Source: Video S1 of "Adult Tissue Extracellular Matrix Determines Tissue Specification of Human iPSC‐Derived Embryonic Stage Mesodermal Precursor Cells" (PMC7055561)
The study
The authors remove the cells from slices (about 800 µm thick) of adult human kidney, heart and lung, leaving the extracellular matrix (dECM). They seed the slices with early mesodermal precursor cells (P-meso) made from human induced pluripotent stem cells, and culture them at an air-liquid interface in medium without added differentiation-inducing factors. They ask whether the tissue origin of the matrix affects what the cells do.

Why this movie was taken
It is the live record of P-meso cells on heart dECM, at day 7 after seeding. The matrix is not described as heparitinase-treated. The view is a single panel that looks like unlabelled transmitted light; no fluorescent marker is mentioned, so colour and brightness do not report a molecule. Which of the three iPSC lines was used is not stated. The file has 88 frames; frame interval, playback speed and scale are not given, and there is no clock or scale bar. The paper does not identify the dark, blurred branching bands.

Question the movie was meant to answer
What is the state and behaviour of the cells on heart matrix at this stage, and does anything in the field change or move over the clip, where and with what timing?

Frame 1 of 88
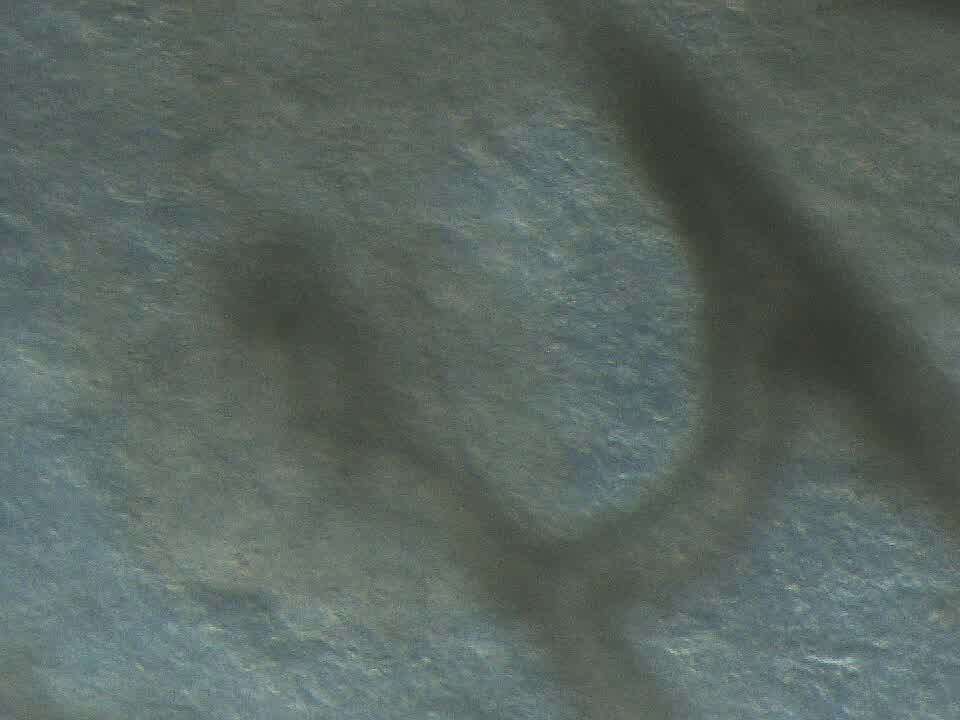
Human mesodermal precursors have spent seven days on a slice of adult heart stripped of its own cells, so any instruction toward a fate must come from the remaining matrix, from the cells themselves or from the basal medium. Heart matrix normally consists of collagen and laminin networks with bound proteoglycans, which anchor cells through integrins, hold growth factors and set stiffness. Early mesoderm can still become cardiac muscle, endothelium, smooth muscle or fibroblasts. In standard directed cultures, iPSC-derived cardiomyocytes often start beating about a week or more after mesoderm induction, when calcium transients begin to drive newly assembled sarcomeres. The clip can therefore test for function: contracting muscle should tug the tissue repeatedly and recoil, whereas migrating cells would drift without a rhythm.

At this moment the cells and matrix form a continuous, finely textured sheet, with much of its grain running obliquely, perhaps following the old myocardial fibres. Single cell borders are not resolved, so cells cannot be told from matrix or their identity read from shape. The dark branching bands lie out of focus and could be vessel remnants, thick matrix septa, folds or dense cell cords. A single still cannot show whether anything contracts.

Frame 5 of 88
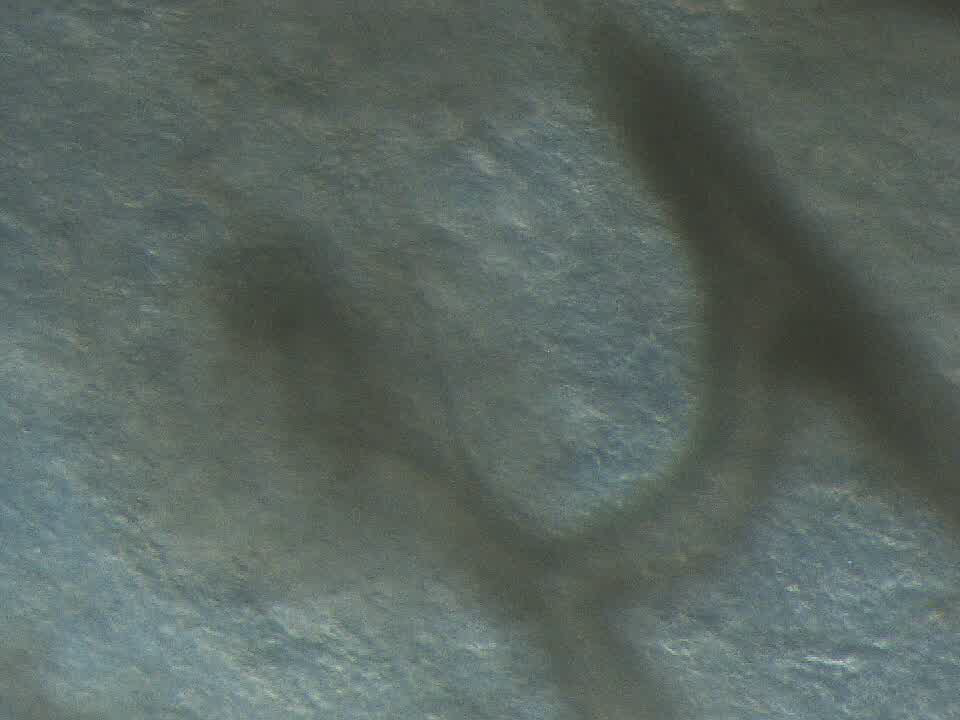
Tissue is pulled sideways over this interval, which fits the start of a contraction but does not prove one. The sheet holds almost still through frame 3. Then, in two frame steps, the fibrous texture around a small dark fold below the left-hand band slides away from the loop by about half a percent of the field's width, while the fold fades and the texture beside it sharpens. The loop's inner left margin becomes more distinct and the upper end of the long band pales slightly.

The lower-right grain and the loop's lower junction move far less, so the whole slice has not simply been shifted. Cells coupled to the matrix are probably shortening and dragging the sheet with them. Because the fold flattens as its surroundings slide, it may be stretched by a pull from elsewhere rather than shortening itself, and some of the change could be motion through focus. The change is too abrupt, relative to the preceding frames, to suggest steady drift, but fluid movement or local settling could do the same. Without recoil or a repeat, neither beating nor cardiomyocyte identity is established.

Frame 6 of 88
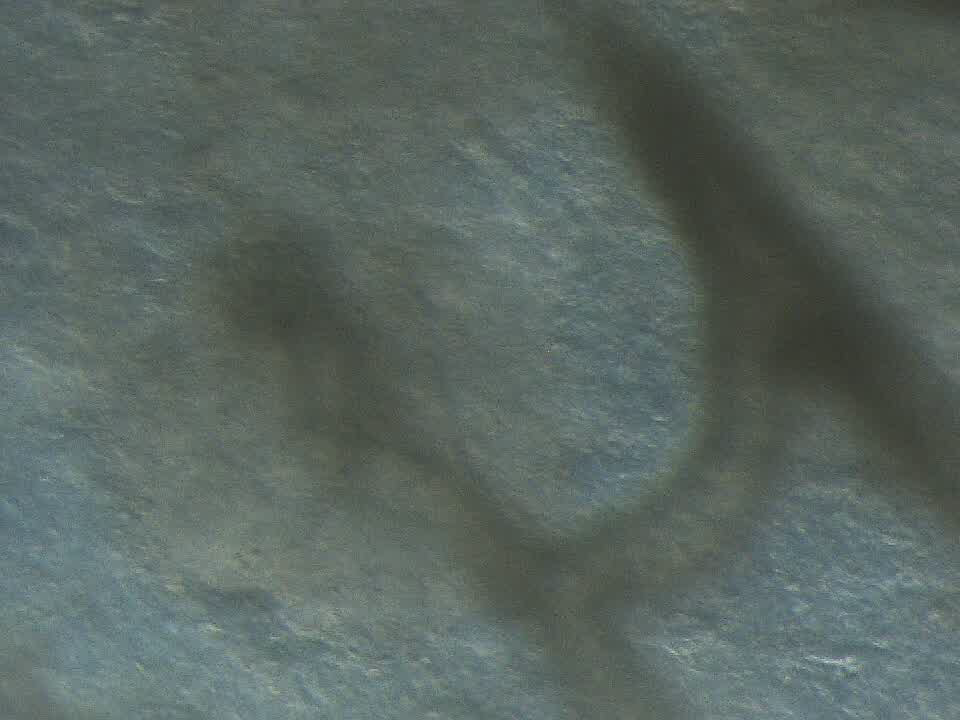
The tissue is suddenly back near its resting shape, so the deformation is reversible, but how it relaxed is probably not recorded. The dark fold below the left-hand band returns, the fibrous texture beside it softens and slides back toward the loop, the loop's inner left margin blurs and the upper end of the long band darkens again. All of this happens in one step, which is larger than either step of the rise, and it comes while the deformation was still growing. Muscle tissue would be expected to pass through a peak and a graded release, so several frames are probably missing here and the speed of this recoil cannot be read.

Return to almost the same shape still counts against settling or a knock, and strengthens the case for a twitch: cells probably shortened together, then relaxed while strained matrix and neighbouring tissue pulled the sheet back. In cardiomyocytes, relaxation follows calcium removal from the cytosol, which lets cross-bridges detach; this movie does not show calcium. One cycle could still be a passing fluid disturbance, so spontaneous beating needs a repeat in the same place.

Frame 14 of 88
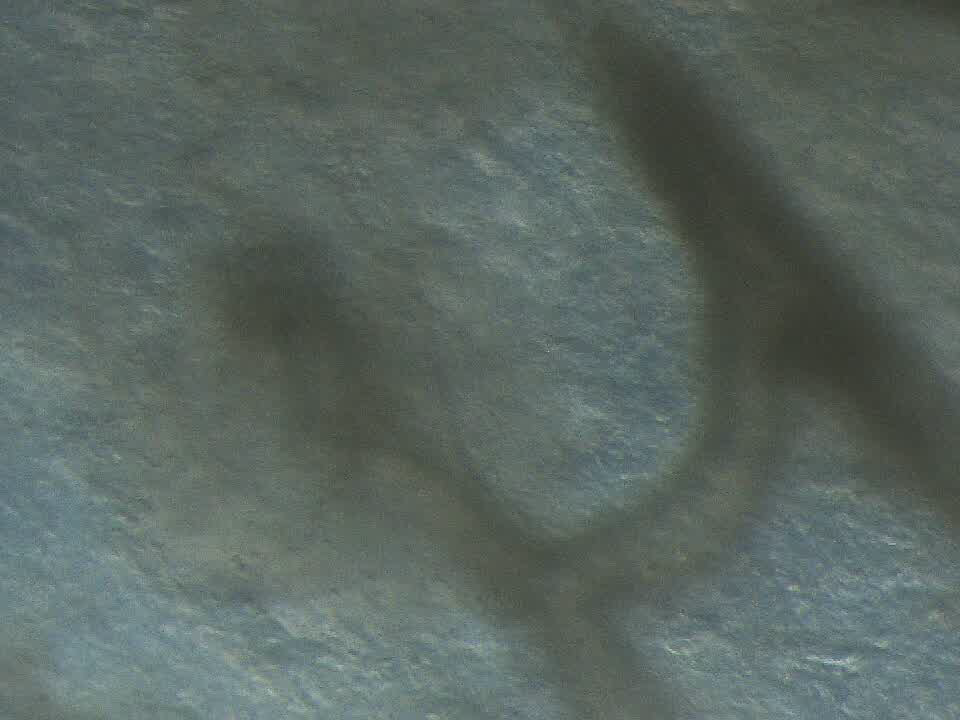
The tissue rests and then begins to deform again in the same way, which is the repeat that was missing. The sheet holds nearly still through frame 12 and stirs slightly at frame 13. By frame 14 the small fold below the left-hand band is fading again and its texture slides away from the loop, the loop's inner left margin has sharpened and the upper end of the long band has paled. The tissue above and to the left of the left-hand band has gone furthest through its change, while tissue beyond the long band has hardly begun, so activation or pull may travel across the sheet.

A second deformation with the same pattern weakens the case for a chance fluid disturbance and favours spontaneous contraction by cells acting together. The onsets lie nine or ten recorded frames apart, but the probable skip after frame 5 makes the true interval longer and unknown. Abrupt onset after rest resembles a twitch following diastole rather than slow migration or sustained fibroblast traction. Immature iPSC-derived cardiomyocytes commonly fire on their own through pacemaker currents and calcium cycling, with gap junctions spreading the signal; that is probably the driver here, though unmeasured. Phasic smooth muscle remains possible.

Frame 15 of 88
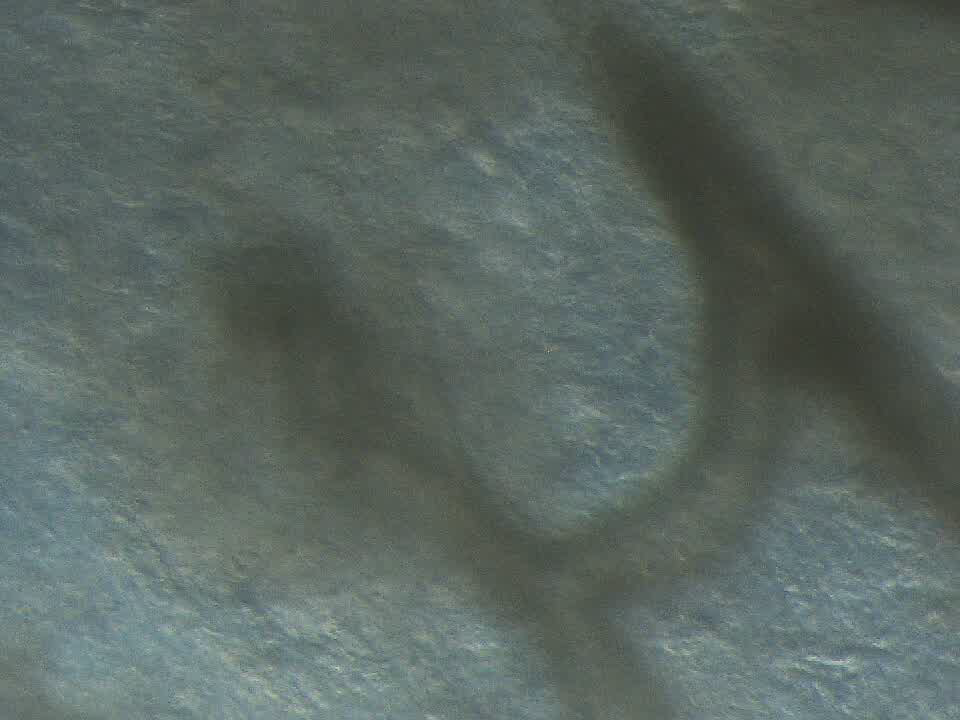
The second contraction deepens rather than relaxing, so shortening continues across at least two frame steps. The fold below the left-hand band, still partly visible in frame 14, now fades further, so the last note caught the deformation partway. Oblique fibrous texture sharpens beside it, and the lower part of the left-hand band darkens against the loop. Tissue beyond the long band, which lagged, is now catching up.

Small marks near the fold have moved away from the loop by a little over half a percent of the field's width since rest, whereas the lower-right grain has moved only about one sixth as far. The pull therefore has a real sideways component, although the sharpening texture suggests that the tissue also tilts or lifts through focus. Shortening cells anchored to a flexible slice would do both. The frame 5 shape is closely approached again, strengthening the case for repeated twitches and suggesting that the first was seen only during its rise. If these are cardiomyocytes, calcium-activated cross-bridges would still be generating tension, but no recoil is visible yet, so this may not be the peak.

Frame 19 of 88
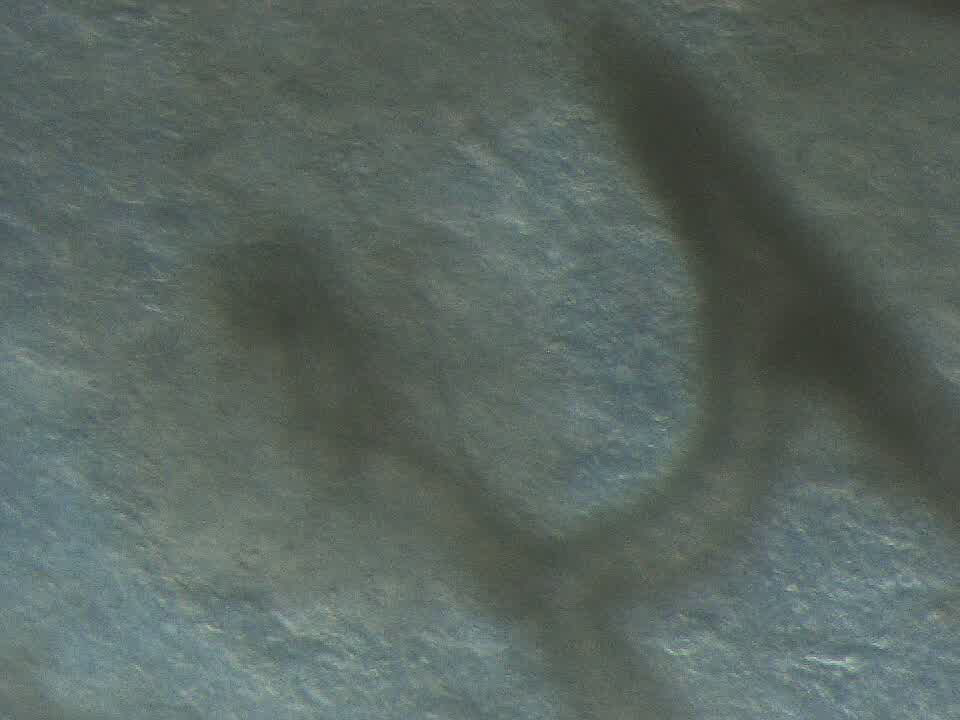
The contracted tissue now relaxes, giving the second twitch its recovery phase. The deformation peaks around frame 16, just after the last note. By frame 19 the fold below the left-hand band has darkened and broadened again, the fibrous texture beside it has softened and slid most of the way back toward the loop, and the upper end of the long band has recovered. Tissue beyond the long band is still mostly deformed, so it releases later, just as it began later.

This repeats the shorten-and-recoil sequence, strengthening the case for spontaneous contraction by coupled cells. A delay that appears in both rise and release fits contraction spreading from the left side of the sheet toward the upper right, although slow passive transmission through the matrix is another possibility. The return is graded over several frames, which supports the idea that the first beat's one-step return was a gap in the recording.

If these are cardiomyocytes, gradual relaxation would fit immature cells, in which sarcoplasmic calcium reuptake is often slow. Viscous matrix recoil could equally draw it out. The tissue is not clearly back to its resting shape, so the second cycle may be unfinished.

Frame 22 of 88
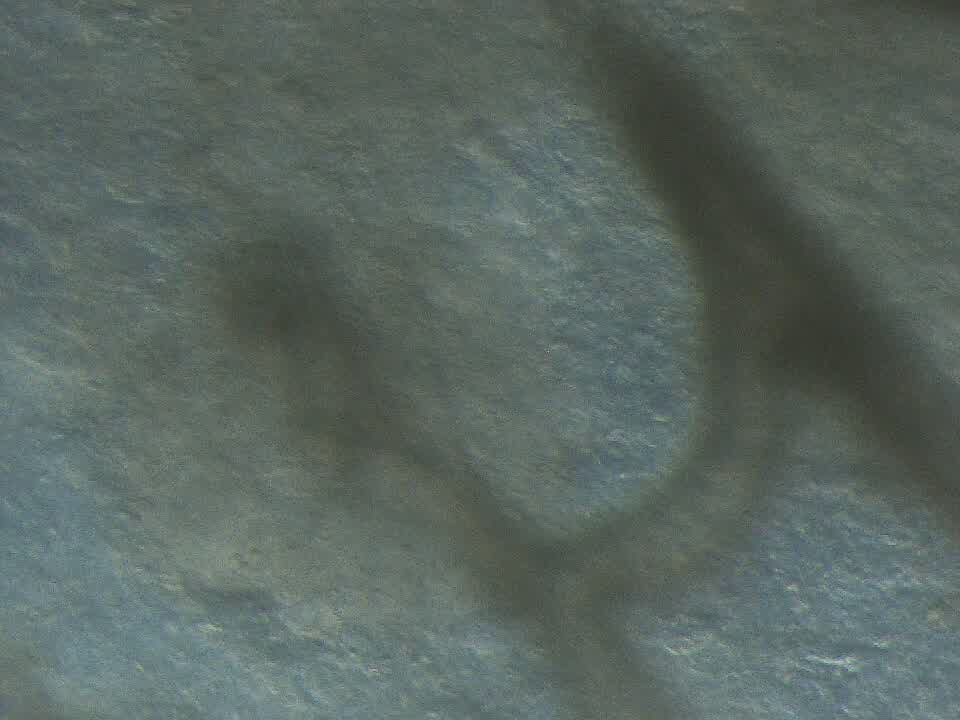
The tissue completes most of its second relaxation, confirming that the cycle was unfinished at frame 19. The fold below the left-hand band deepens and gains a clearer edge mainly through frame 21, then changes little by frame 22, while the fibrous texture beside it softens. The tissue beyond the long band, which lagged, has now largely followed, so recovery reaches across the sheet and not only the fold.

This second cycle is asymmetric: the tissue deformed within about two frames but took about twice as long to recover, and the return slows near its end. A fast rise and slower decay fits a muscle twitch, in which cross-bridges engage quickly as calcium rises and detach as it is pumped away. The slowing tail could also come from viscoelastic recoil of the matrix, and the movie cannot separate the two.

With the fold again resembling its resting form, the cells are probably entering a pause between beats. A third contraction would give the first uninterrupted interval.

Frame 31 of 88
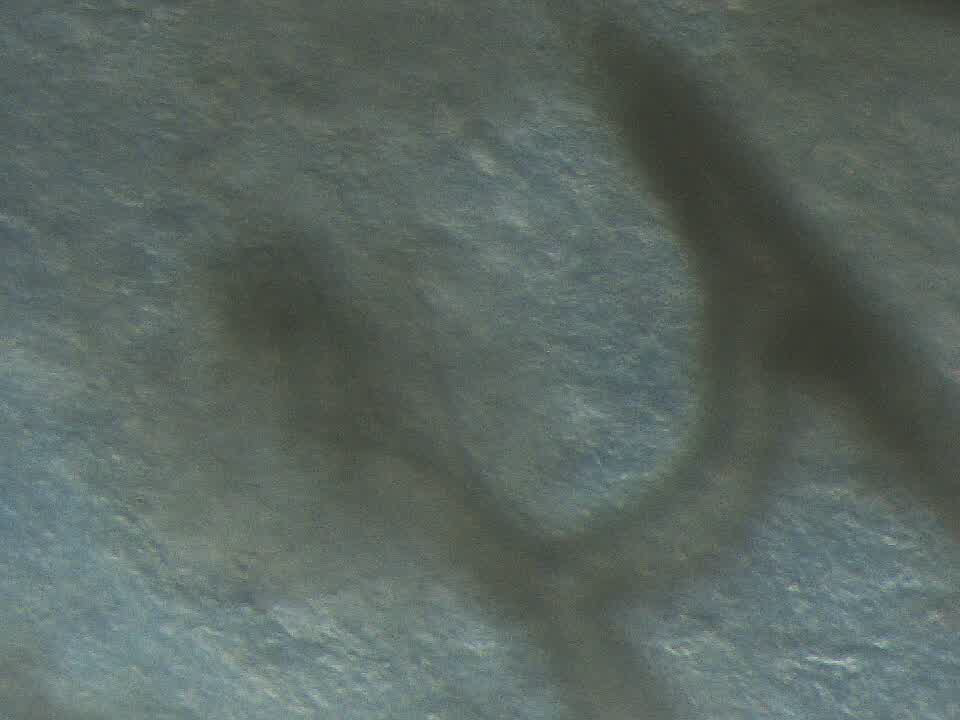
The cells contract a third time after a pause, giving the first interval that can be read without a break. The tissue rests from frame 22 through frame 29 with no clear drift. By frame 31 the fold below the left-hand band has flattened most of the way, fibrous texture beside it and inside the loop has sharpened, and the upper end of the long band has paled. Tissue beyond the long band again lags behind, having covered only about a third of its change.

Three deformations of the same form, separated by rest, make spontaneous contraction by coupled muscle-like cells the best reading, and a fluid disturbance unlikely. The same left-to-right order in two successive beats suggests that the trigger arises on the left or beyond that edge, though passive mechanical delay is not excluded. The second and third onsets are sixteen or seventeen frames apart. The shorter apparent gap before them spans the probable skip at frame 6, so it is no evidence of irregular beating. Abrupt onset after quiet favours a triggered, nearly synchronous twitch over slow fibroblast traction, but phasic smooth muscle is not excluded.

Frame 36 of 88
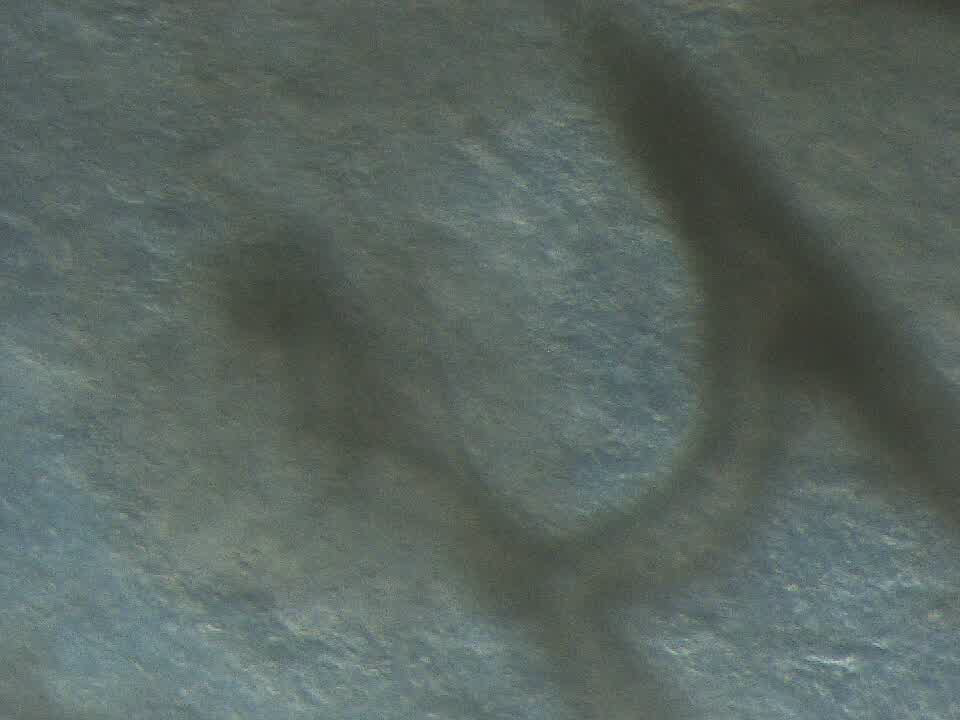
The tissue reaches its third peak around frames 32 to 33 and then lets go, giving this twitch its relaxation. From frame 34 to 36 the fold below the left-hand band darkens and broadens again, the grain beside it softens, the lower edge of that band blurs, and the upper end of the long band returns. Around the fold most of the deformation is gone by frame 36, whereas tissue beyond the long band is only about half released. The late starter is again the late finisher.

This time course closely repeats the second twitch: quick onset, short peak, slower recovery, with four to five frames between half-rise and half-fall in both. That fits cells whose contractile response, once triggered, is reproducible, with calcium removal and matrix recoil together setting the return. The repeated lag fits an excitation wave crossing coupled cells, though voltage is not measured and matrix could transmit some of the pull slowly. The first beat cannot be compared, because its release was not recorded. Cardiomyocytes remain the likeliest source, without marker proof.

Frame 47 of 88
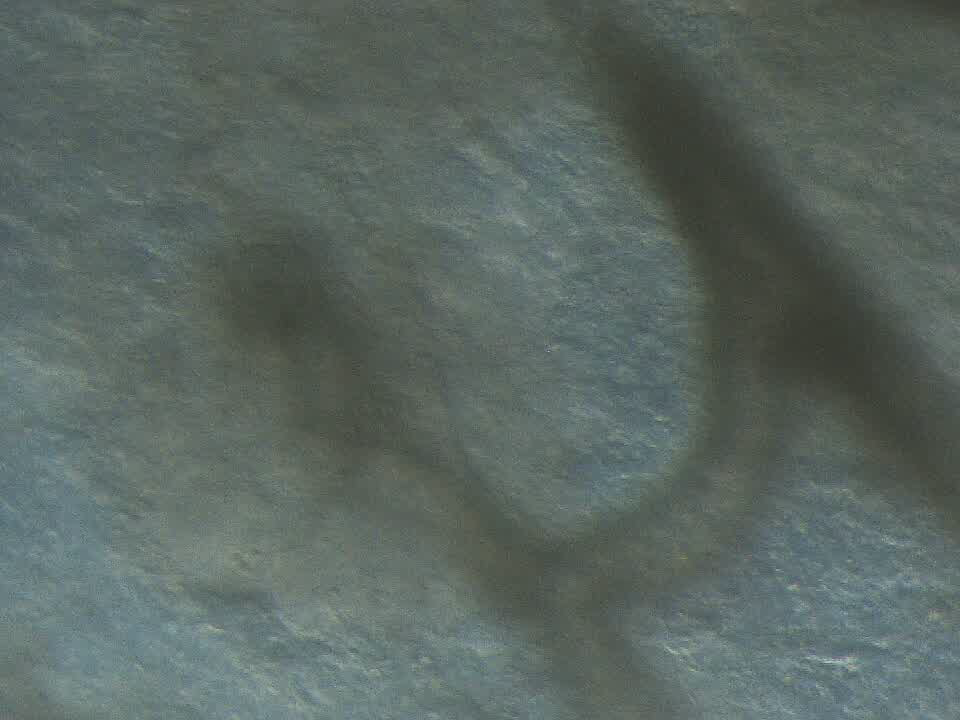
The tissue finishes its third relaxation and then rests, so the shallow fold at frame 36 was indeed an incomplete recovery. The fold below the left-hand band deepens and regains its edge by about frame 38 to 40, then stays much the same through frame 46, and tissue beyond the long band also settles. The sheet returns close to the shape it had between earlier beats, so these cells strain the matrix elastically and are not visibly remodelling it or leaving a lasting contracture.

If the cells are cardiomyocytes, cytosolic calcium would be low during this pause and the membrane drifting toward its next spontaneous firing threshold; neither is measured here. At frame 47 the fold looks slightly thinner and the upper end of the long band slightly paler, possibly the first sign of a fourth contraction. The difference is small. If it grows, the interval would be close to the sixteen or seventeen frames between the second and third beats, which would point to a fairly regular trigger.

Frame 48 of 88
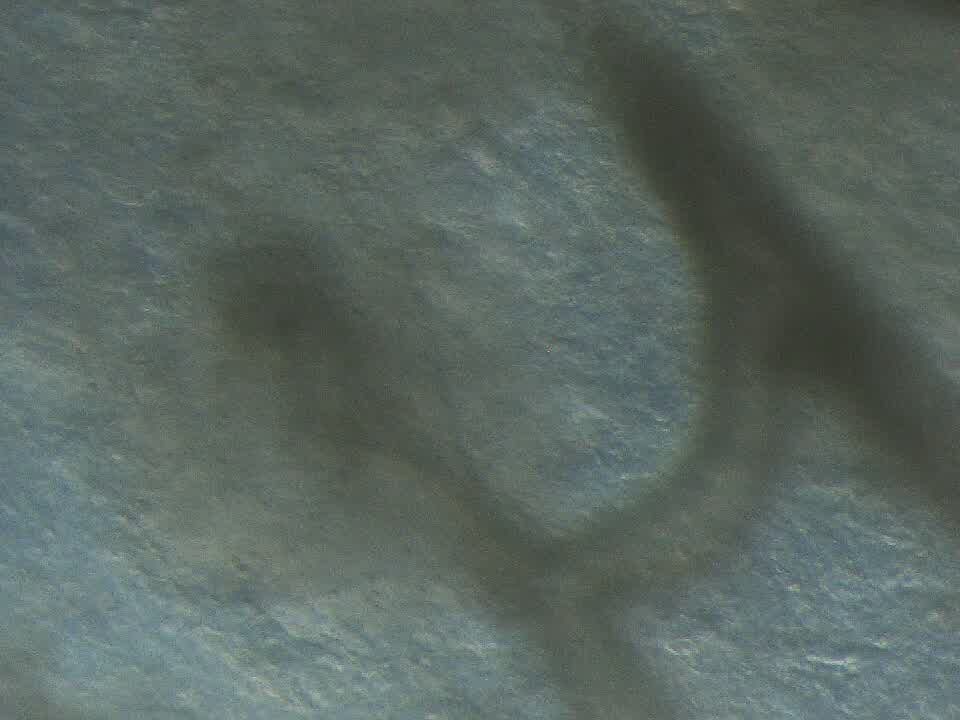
The cells contract a fourth time, so the faint change at frame 47 was probably the start of this beat. In a single frame step the fold below the left-hand band flattens most of the way, and oblique fibrous texture sharpens along its former edge as it slides away from the loop. Small marks at the lower right move much less, and tissue beyond the long band has covered only about a third of its change, so the pull is strongest around the fold but reaches the rest of the sheet with a delay.

More than half of the fold's deformation arrives in that step, which fits near-synchronous activation of many coupled cells. In cardiomyocytes, this would mean an action potential crossing gap junctions and releasing calcium onto sarcomeres in many cells almost together; the left-first order would suit such a wave, but none of that is measured here.

The onset comes about seventeen frames after the third, close to the previous interval. A stable pacemaker could explain this, but two similar intervals are little evidence, and recoil has yet to appear.

